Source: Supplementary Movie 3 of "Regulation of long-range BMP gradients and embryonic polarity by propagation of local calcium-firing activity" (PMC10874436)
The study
The authors ask how distant parts of an early chick embryo communicate so that normally only one primitive streak, the site of gastrulation, forms. They cut, graft, treat with drugs and film embryos in culture, before and during streak formation.

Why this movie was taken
It is part of the basic description of calcium in unmanipulated embryos, here at the early primitive streak stage (HH stage 2); a companion movie shows an embryo before the streak. The live embryo was loaded with the dye Cal-520 AM (brighter when calcium rises) and filmed on an inverted confocal microscope. Left: bright field. Right: Cal-520 fluorescence of the same field, pseudo-coloured by intensity (dark blue low, through purple to orange-yellow high). White lines in both panels mark the borders of the marginal zone, a peripheral extraembryonic ring. The clock is mm:ss, from 00:00 to 12:27 over 210 frames, so about 3.6 s per frame. No scale bar; the orientation of the field is not stated.

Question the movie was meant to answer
Does the calcium signal change over these minutes without any treatment, and if so where in the field, and how does each change look in space and time?

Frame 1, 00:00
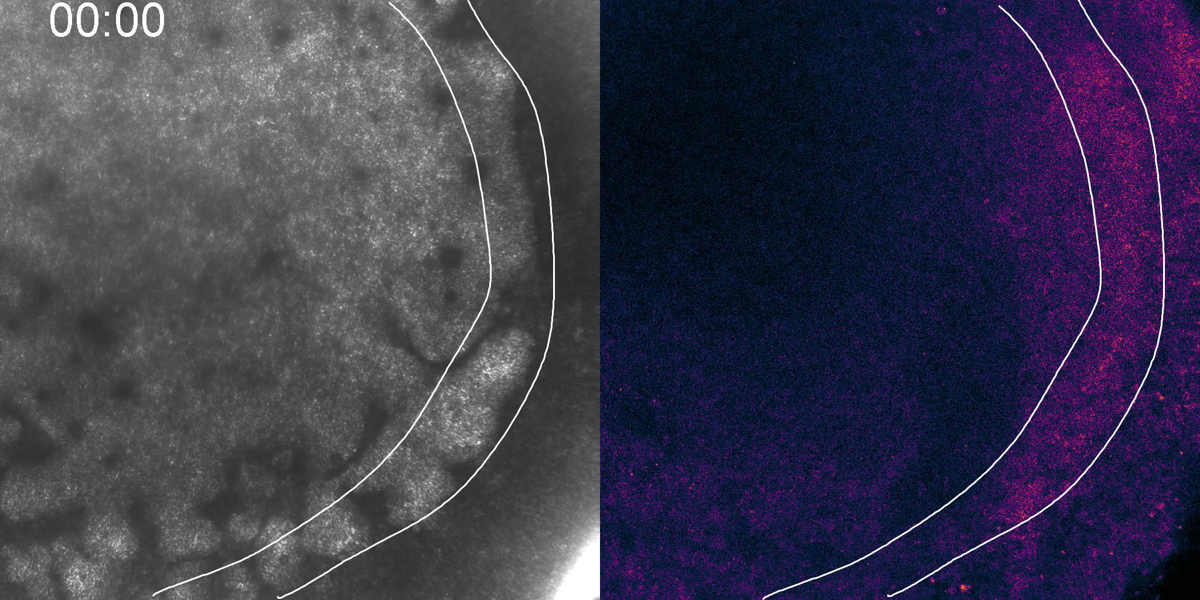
The chick embryo at this stage is a flat disc. A central area pellucida, made of epiblast over a sparser lower layer, is ringed by the marginal zone and then by the yolk-laden area opaca. From other work, the posterior marginal zone induces the primitive streak nearby, while inhibitory influences, including signals from the hypoblast, help prevent further streaks elsewhere. How distant regions coordinate quickly enough is unsettled. Calcium is a candidate, because rises can pass between cells through gap junctions or released ATP, far faster than cells move. Filming an untreated embryo asks whether its tissues make such signals spontaneously.

Here part of the disc is in view. Lobed, granular masses separated by dark clefts lie within and inside the marginal zone; these are probably yolky lower-layer or germ-wall cells. No streak can be identified with confidence. Cal-520 is already brighter along much of the marginal zone than in the central area pellucida, with patches in the area opaca and a fainter haze in part of the pellucida. This may mean higher resting calcium, but thicker tissue, uneven dye loading or focus on a curved disc could give the same gradient. The embryo shows no sharply bounded flash or wavefront yet, so this frame serves as the baseline.

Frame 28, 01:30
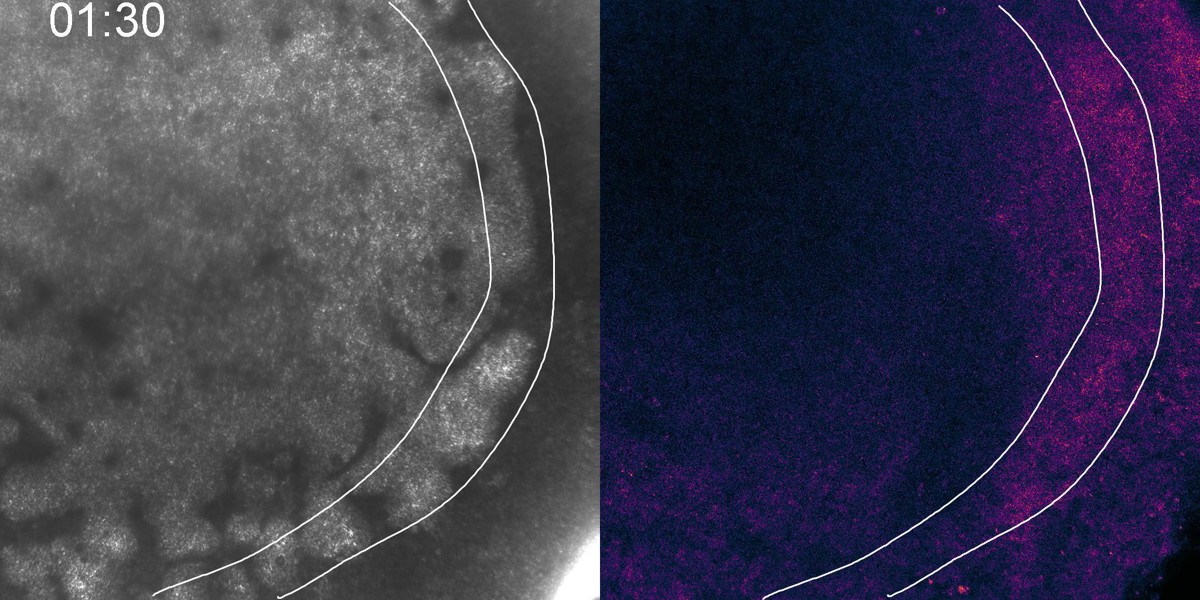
A cell, or part of a cell, in the area opaca just outside the marginal zone gives the clearest calcium rise in this interval. A faint Cal-520 spot marks the place from the start, jumps in brightness between 00:51 and 00:54, stays high until about 01:09 and is back at its faint resting level by 01:18. The rise therefore lasts about 20 seconds, with no visible spread to neighbours. In other cells, IP3-receptor release from the endoplasmic reticulum raises calcium and pumps remove it within tens of seconds; that would fit here, but a stressed cell could look similar.

Deep in the area pellucida, two touching spots brighten together at 00:06 and fade over about ten seconds, so the tissue inside the ring is probably not silent either.

The marginal zone keeps its raised, patchy signal without a clear flash or wave. That steadiness fits stable differences in resting calcium, dye loading or tissue thickness. The faint pellucida haze dims slightly, perhaps from bleaching. So far, nothing here shows long-range signalling.

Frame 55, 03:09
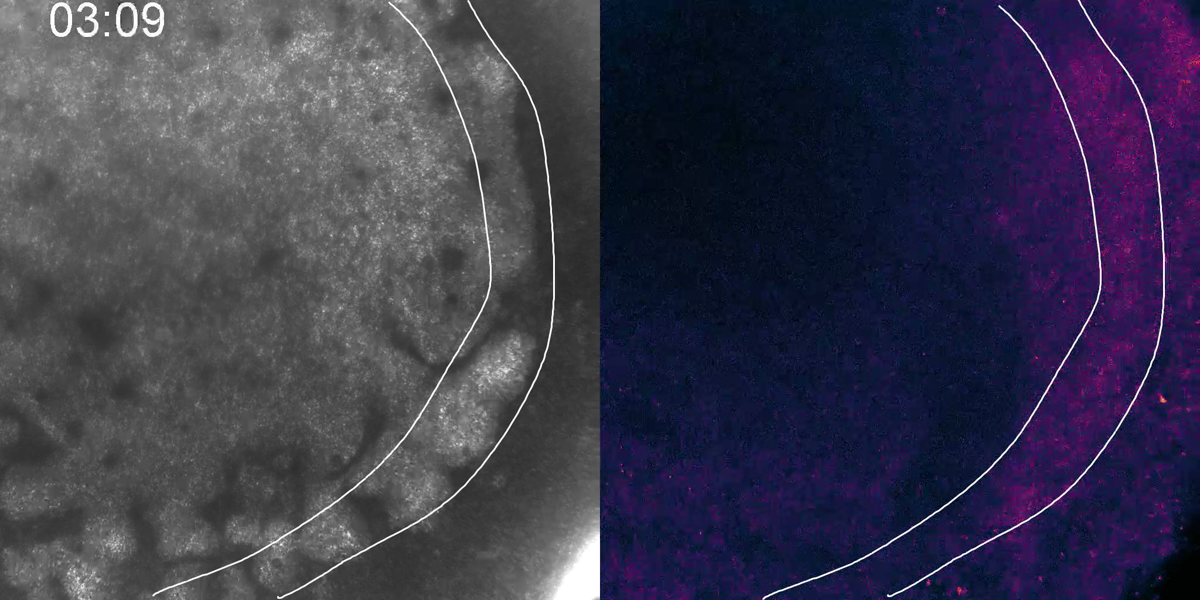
Two groups of cells fire together in the first strong transients of the movie. At 01:54, absent at 01:48, one Cal-520 cluster lights up across the outer border of the marginal zone and another just inside its inner border, in the edge of the area pellucida. Both fade by about 02:03. The ring tissue between them does not light up, so a shared trigger such as ATP or a chance coincidence is as likely as spread through gap junctions. Each cluster reaches full size within one frame and fades in place, as a few coupled cells might.

The spot in the area opaca, just outside the marginal zone, rises again, peaking at 02:03 to 02:06, fading by about 02:24 and rising once more from 03:06. Its peaks come about a minute apart at the same place, which fits a cell that repeatedly releases and clears calcium. A leaky, stressed cell remains possible.

The marginal-zone tissue has begun to slide slowly along the ring, by about a twentieth of the ring's width since the start, while the middle of the area pellucida stays put. The loss of fine speckle is compression, so the slight dimming is not good evidence of falling calcium.

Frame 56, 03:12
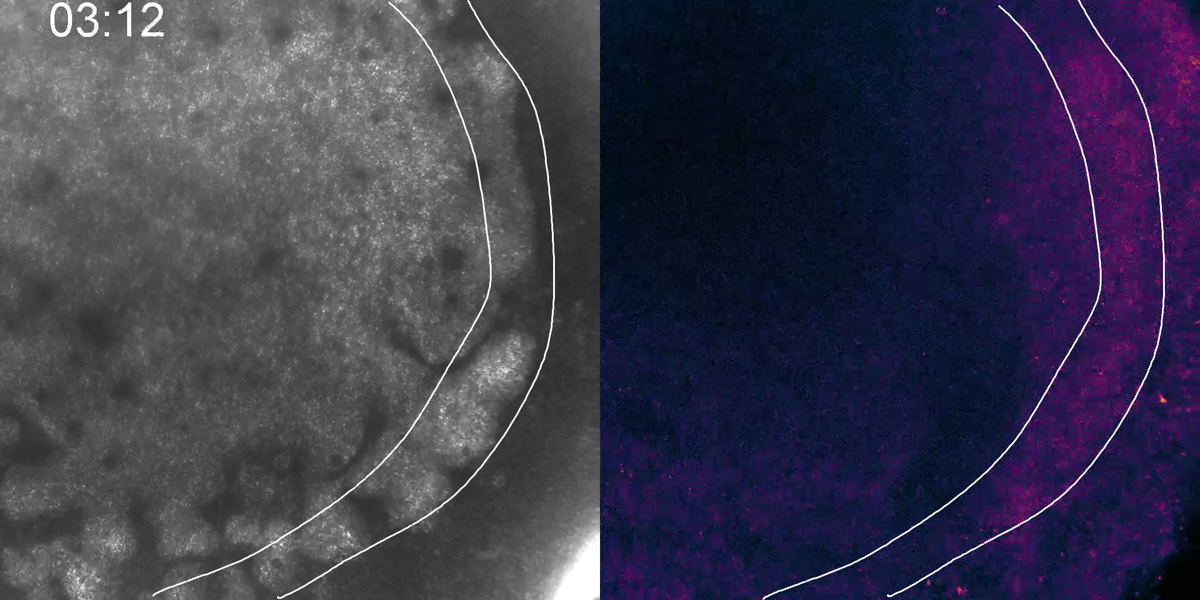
The embryo shows no clear new calcium event over these three seconds or so. The small site in the area opaca, just outside the marginal zone, is still bright in the same place. Its latest rise therefore lasts beyond a single frame, which argues against camera noise and fits a cell whose calcium has not yet been cleared. The cells around it have not brightened, so there is still no sign that this rise passes to neighbours through gap junctions or released ATP.

The marginal zone and the adjoining edge of the area pellucida keep the same patchy Cal-520 pattern. A small, faint patch just inside the marginal zone is present in both frames and neither grows nor moves. The slight differences in speckle are no larger than frame-to-frame flicker, so they do not show a change in calcium. A fast intercellular wave could have moved visibly in this time, but none is seen.

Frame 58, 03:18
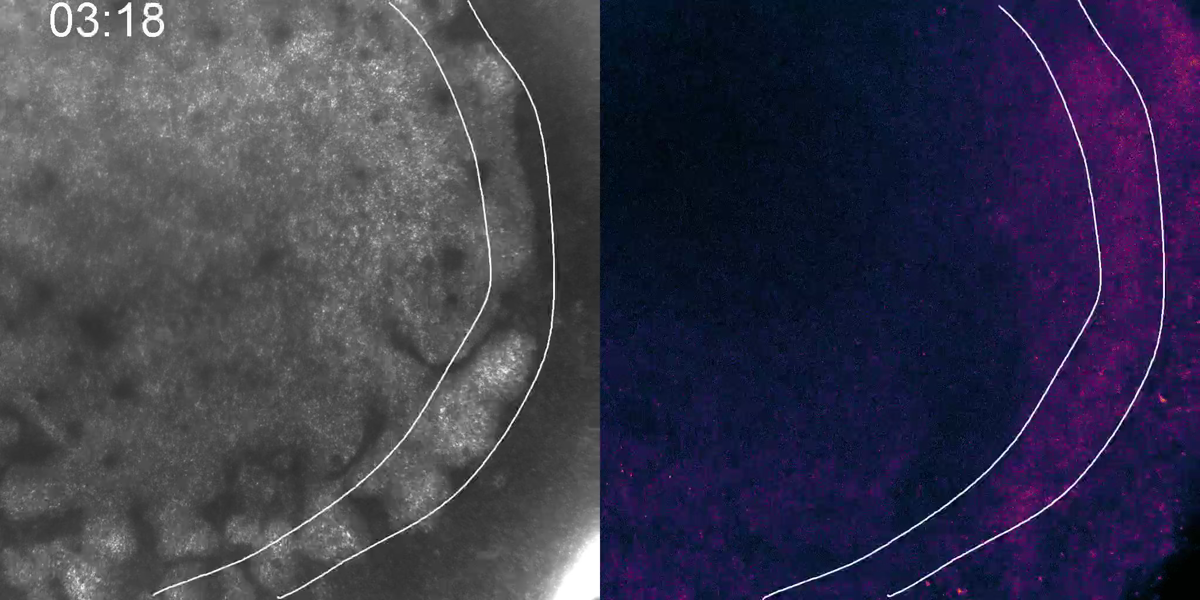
The small site in the area opaca, just outside the marginal zone, may be starting to clear its latest calcium rise: its Cal-520 signal stays bright for the first few seconds, then looks slightly weaker and smaller by 03:18. It has been bright since at least 03:09, so this rise has lasted roughly ten seconds. A slow fall of this kind would fit pumps returning calcium to the endoplasmic reticulum or out of the cell, but the drop is close to frame-to-frame flicker and needs later frames to confirm it. The neighbouring cells still do not brighten, so nothing suggests the signal is being passed on.

The marginal zone and area pellucida show no detectable calcium change. The brighter patches along the marginal zone hold their positions, as does the tissue in bright field, which again fits a stable regional difference in resting calcium, dye loading or thickness rather than a wave.

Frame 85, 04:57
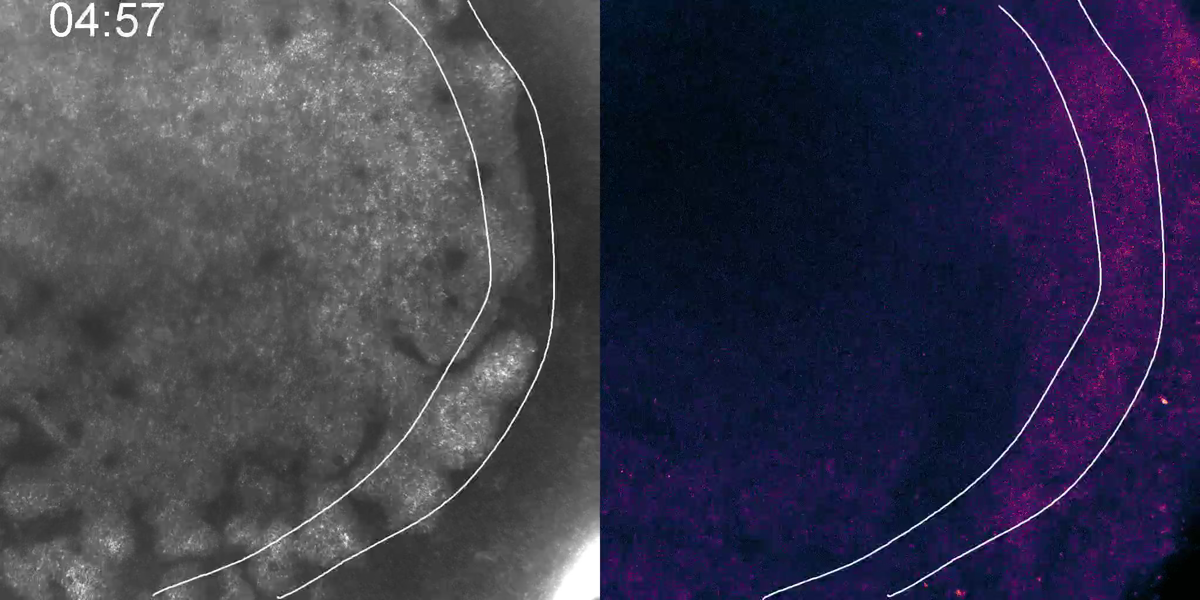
Cells in and around the marginal zone fire a run of separate, brief calcium transients. One small cluster lights up more than a ring's width inside the area pellucida from 03:30 to 03:42. Another straddles the inner border at the bend from 03:33 to 03:42. A third flashes at the outer border, away from the bend, at 04:12 and is nearly gone by 04:18. Near the other end of the visible ring, a cluster in the inner half appears at 04:27, and a second beside it, toward the outer border, at 04:30; both fade by about 04:39. That order could be calcium, IP3 or ATP passing a short way across the ring, or two neighbours firing by chance. Elsewhere the clusters stay in place, and no wave runs along the ring.

The area opaca site only partly dips at 03:24. It rises again until 03:51, is low by 04:00 and jumps up at 04:54 to 04:57, so its next full rise comes later than the earlier one-minute spacing.

The marginal-zone tissue keeps sliding along the ring, now by nearly a tenth of its width. Its broad signal persists; the sharper graininess late on is probably compression, not many new calcium events.

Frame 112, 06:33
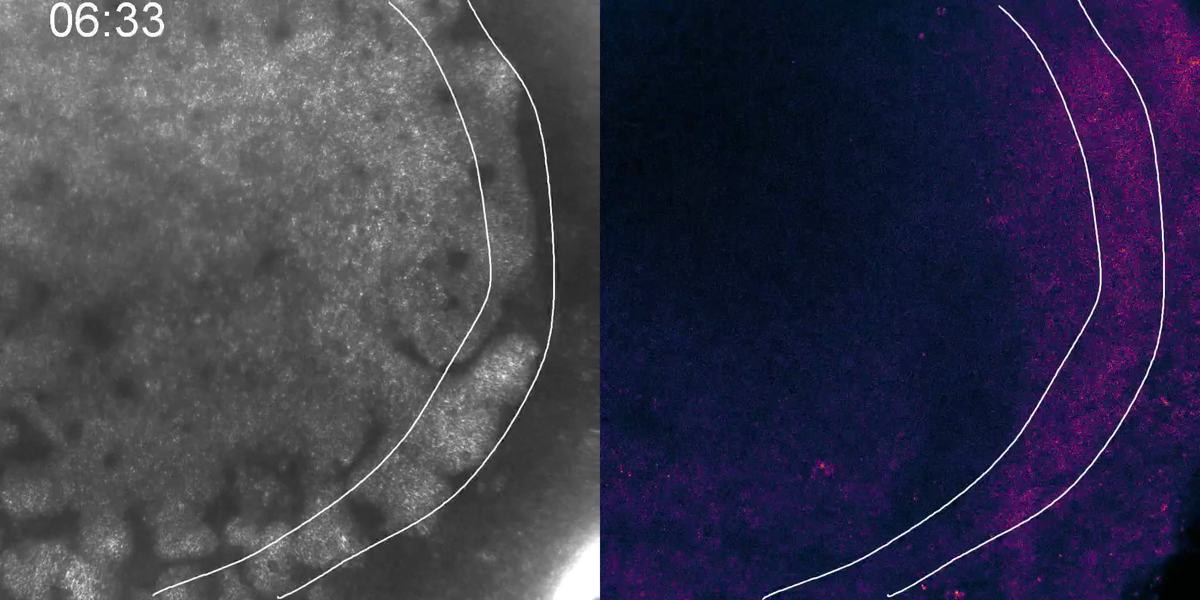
Small groups of cells on both sides of the marginal zone and within it fire one after another. Cal-520 clusters light up in the ring near its outer border (05:15 to 05:21), in the area opaca just beyond that border (05:51 to 05:57), in the area pellucida beside the lobed masses (06:09 to 06:15), in the ring close to the first site (06:18 to 06:24) and, weakly, just inside the inner border (06:24). A further cluster in the hazy pellucida is absent at 06:30 and bright at 06:33, so its calcium rose within about three seconds. The pellucida events lie close to the lobed masses, so epiblast or lower-layer cells could be responsible.

These sites are scattered, each lights up without the tissue between them brightening, and none travels. Independent firing, or local triggers such as ATP, fits better than one spreading wave. Adjoining cells within a cluster may still share calcium or IP3 through gap junctions.

The area opaca site peaks at 04:57 to 05:03, fades by 05:12, is bright again from 06:06 to 06:18 and is weak by 06:27. This supports repeated release and clearance at a fixed place, roughly once a minute, without recruiting neighbours.

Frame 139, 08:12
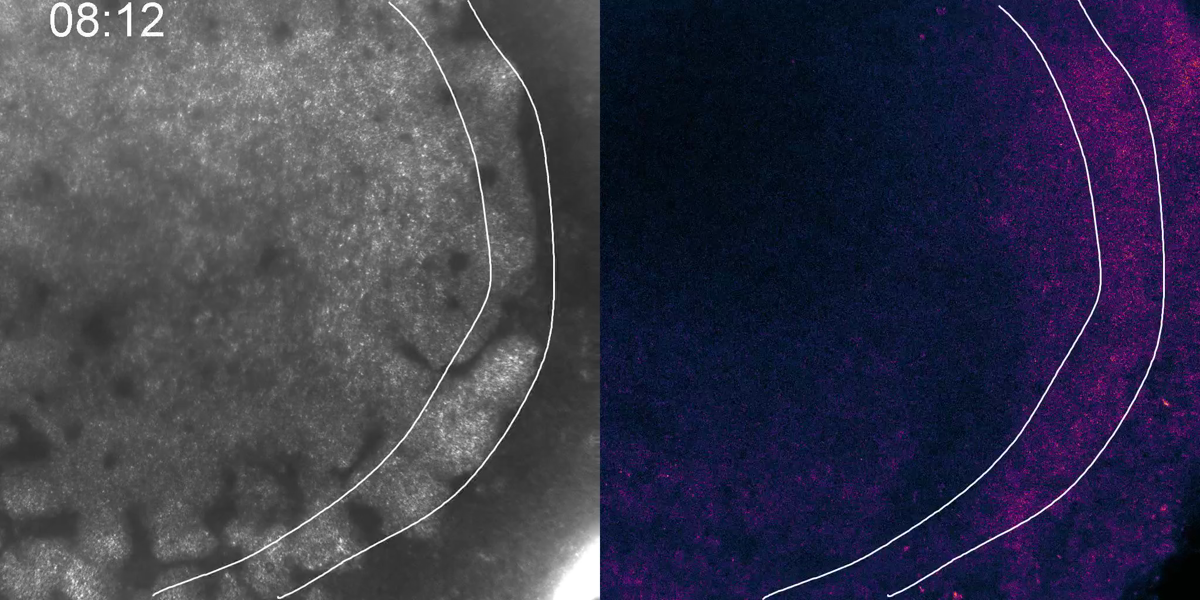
The pellucida cells that lit up at 06:33 clear their calcium within seconds: their Cal-520 cluster is already faint at 06:36 and gone by 06:42. It is followed by a series of equally brief transients, so the tissue is active rather than quiet. Clusters flash in the ring at the bend (07:00), as a broad, fainter patch farther along the ring (07:06), just inside the inner border (07:12) and in the area opaca (07:27). At 07:30 to 07:36 the outer border fires at nearly the same place as at 04:12, so some cells or their neighbourhood can fire again after a few minutes. At 07:45 two clusters light together, one just inside the inner border and one deep in the area pellucida, too far apart for a continuous spread to be likely within one frame.

Most are bright for only one or two frames, which suggests fast release and clearance. If calcium, IP3 or ATP passes between these cells, it does not visibly carry firing beyond the cluster.

The area opaca site is weak until about 07:27, rises at 07:30, declines slowly and climbs again from about 08:12. The marginal-zone tissue goes on sliding along the ring beneath its steady broad signal.

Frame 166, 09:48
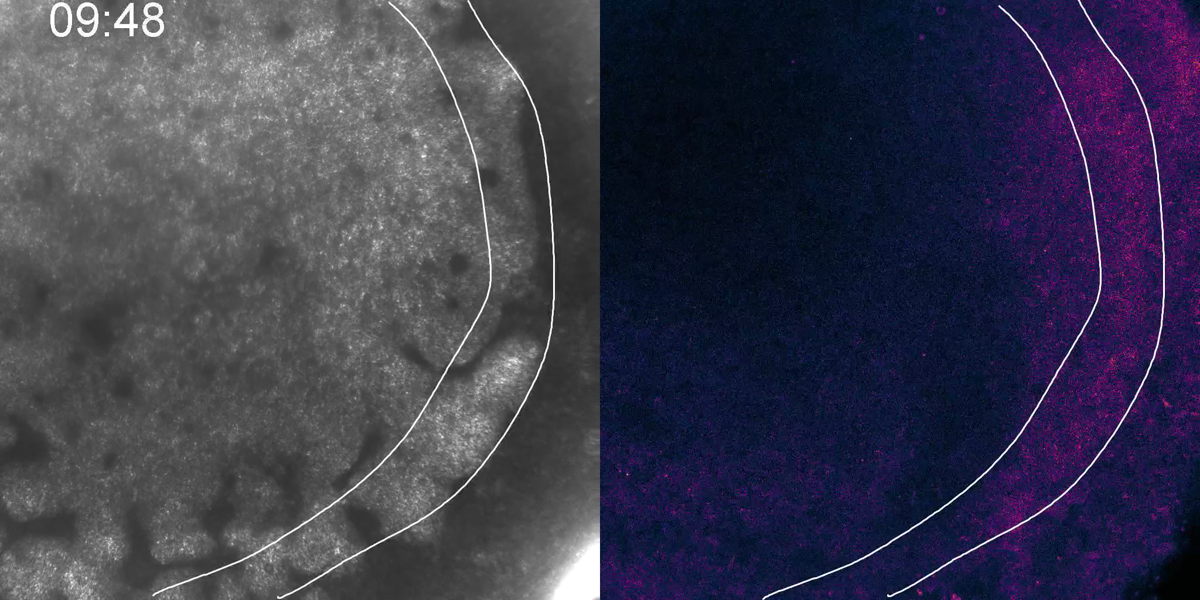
Cells in and around the marginal zone fire their most concentrated burst so far. At 08:39, absent at 08:36, three Cal-520 clusters appear at once: one within the ring, one crossing its outer border into the area opaca, and a smaller one in the pellucida near the bend. A fourth lights up within the ring, between the first two and the bend, at 08:42, while the outer one enlarges slightly. All are gone or nearly gone by 08:54. The tissue between them stays dark, so a shared trigger, an unseen link between cells or chance could explain the timing; a continuous wavefront does not.

Firing then scatters again: a faint pellucida patch (08:48 to 08:54), the outer border (08:54), the pellucida near the lobed masses (09:06 to 09:12), just inside the inner border close to where cells fired at 07:12 (09:12 to 09:18), the ring near its outer border (09:27 to 09:36) and deep pellucida (09:33). The ring is back to its steady signal by 09:48. The area opaca site is bright from 08:15 to 08:36, flickers up again at 08:48 and is low by 08:57.

The marginal-zone tissue has now slid along the ring by about a sixth of its width, and in bright field a cleft at the bend has widened between lobed masses.

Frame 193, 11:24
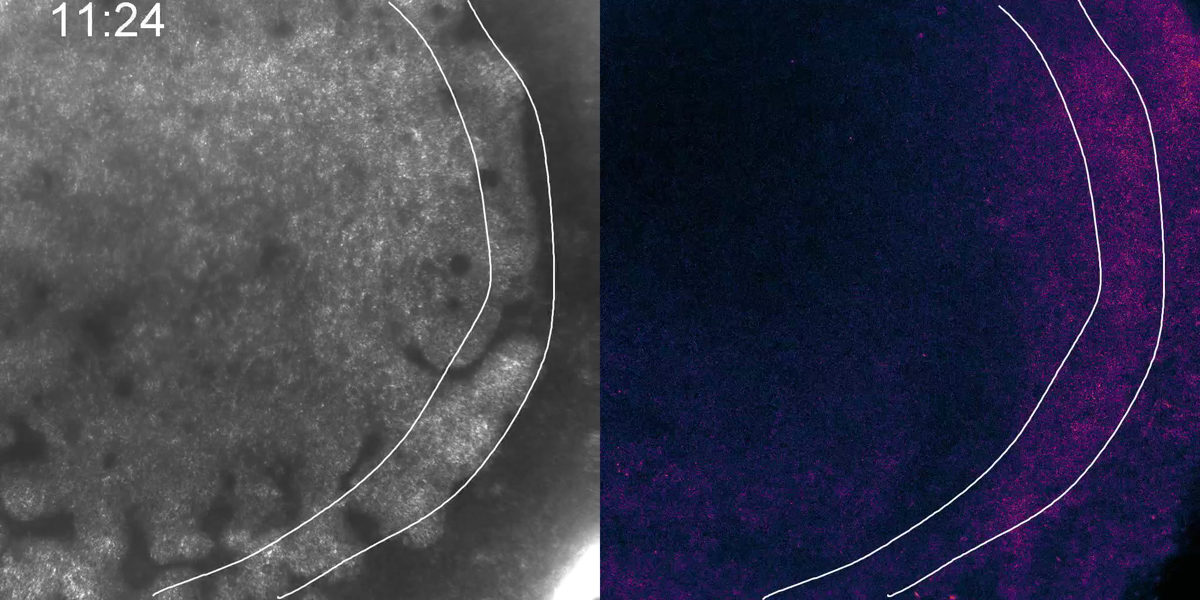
Scattered groups of cells keep firing brief transients, many of them in the area pellucida. A broad, faint Cal-520 patch appears just inside the inner border at 10:00, a compact one near the lobed masses at 10:03, another inside the border near the bend at 10:27 to 10:30, and one deep in the pellucida at 10:30. Within the ring, clusters light up well away from the bend at 10:54 and on the other side of the bend at 10:57. The strongest fires in the pellucida near the bend: absent at 11:00, bright at 11:03, slightly larger at 11:06 and gone by 11:15. This small growth could be spread among a few coupled cells, but it stops there. The tissue between the sites does not light up in sequence, so independent firing is more likely than one travelling wave.

The area opaca site peaks at 10:00 and again at 11:03 to 11:06, about a minute apart, and is at rest by 11:24. The spot has moved outward since the start, as has the area opaca around it, though less far. It is therefore more likely part of the tissue than loose debris.

The marginal-zone tissue continues to slide along the ring, and its broad signal persists.

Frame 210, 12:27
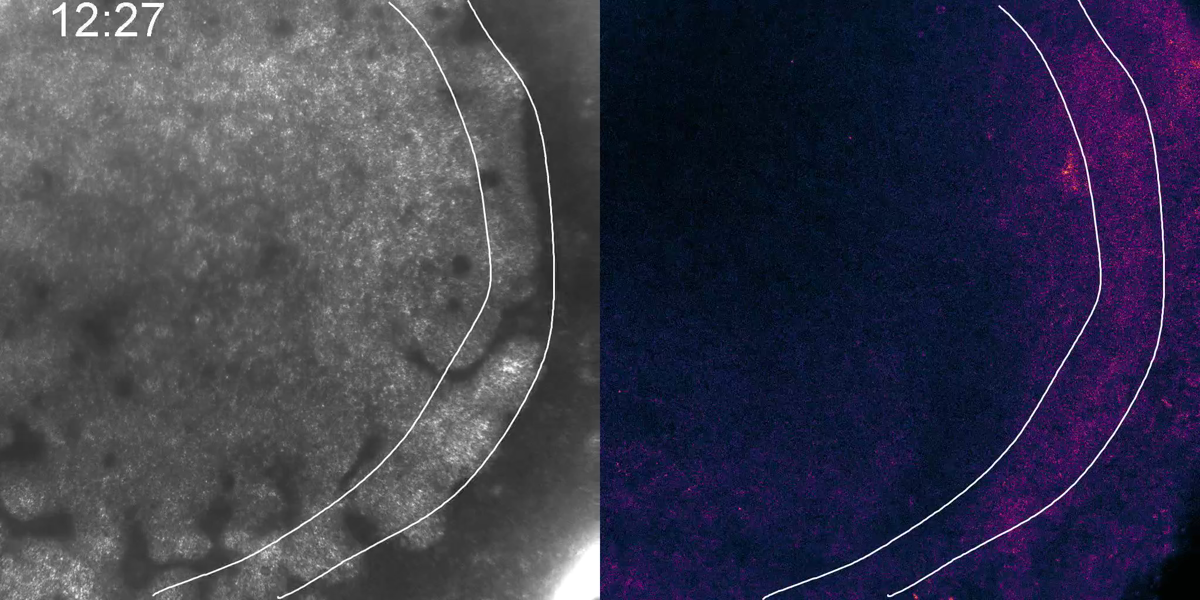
Cells just inside the inner border of the marginal zone, at the edge of the area pellucida, are firing a new calcium transient as the movie ends. Their Cal-520 cluster, stretched roughly along the border and one of the largest seen, is absent at 12:24 and bright at 12:27, so calcium rose within about three seconds. Such speed fits release from stores, perhaps shared by a few coupled cells. Recording stops before they clear it, so whether this event spreads is unknown. Before it, only a weak pellucida patch (11:33) and a compact spot in the ring near its inner border (11:42 to 11:48) fire.

The area opaca site is high again from 11:48 to about 12:06 and falls by 12:15, without recruiting neighbours.

Over twelve minutes, this untreated embryo therefore shows frequent spontaneous calcium activity: some forty brief events, densest in the marginal zone, and one repeating site outside it, over a steady regional signal. None becomes a travelling wave. Meanwhile the ring tissue has moved along its own length by about a fifth of its width. These transients could serve local signalling, but the movie does not show that they carry information across the embryo or influence the streak.

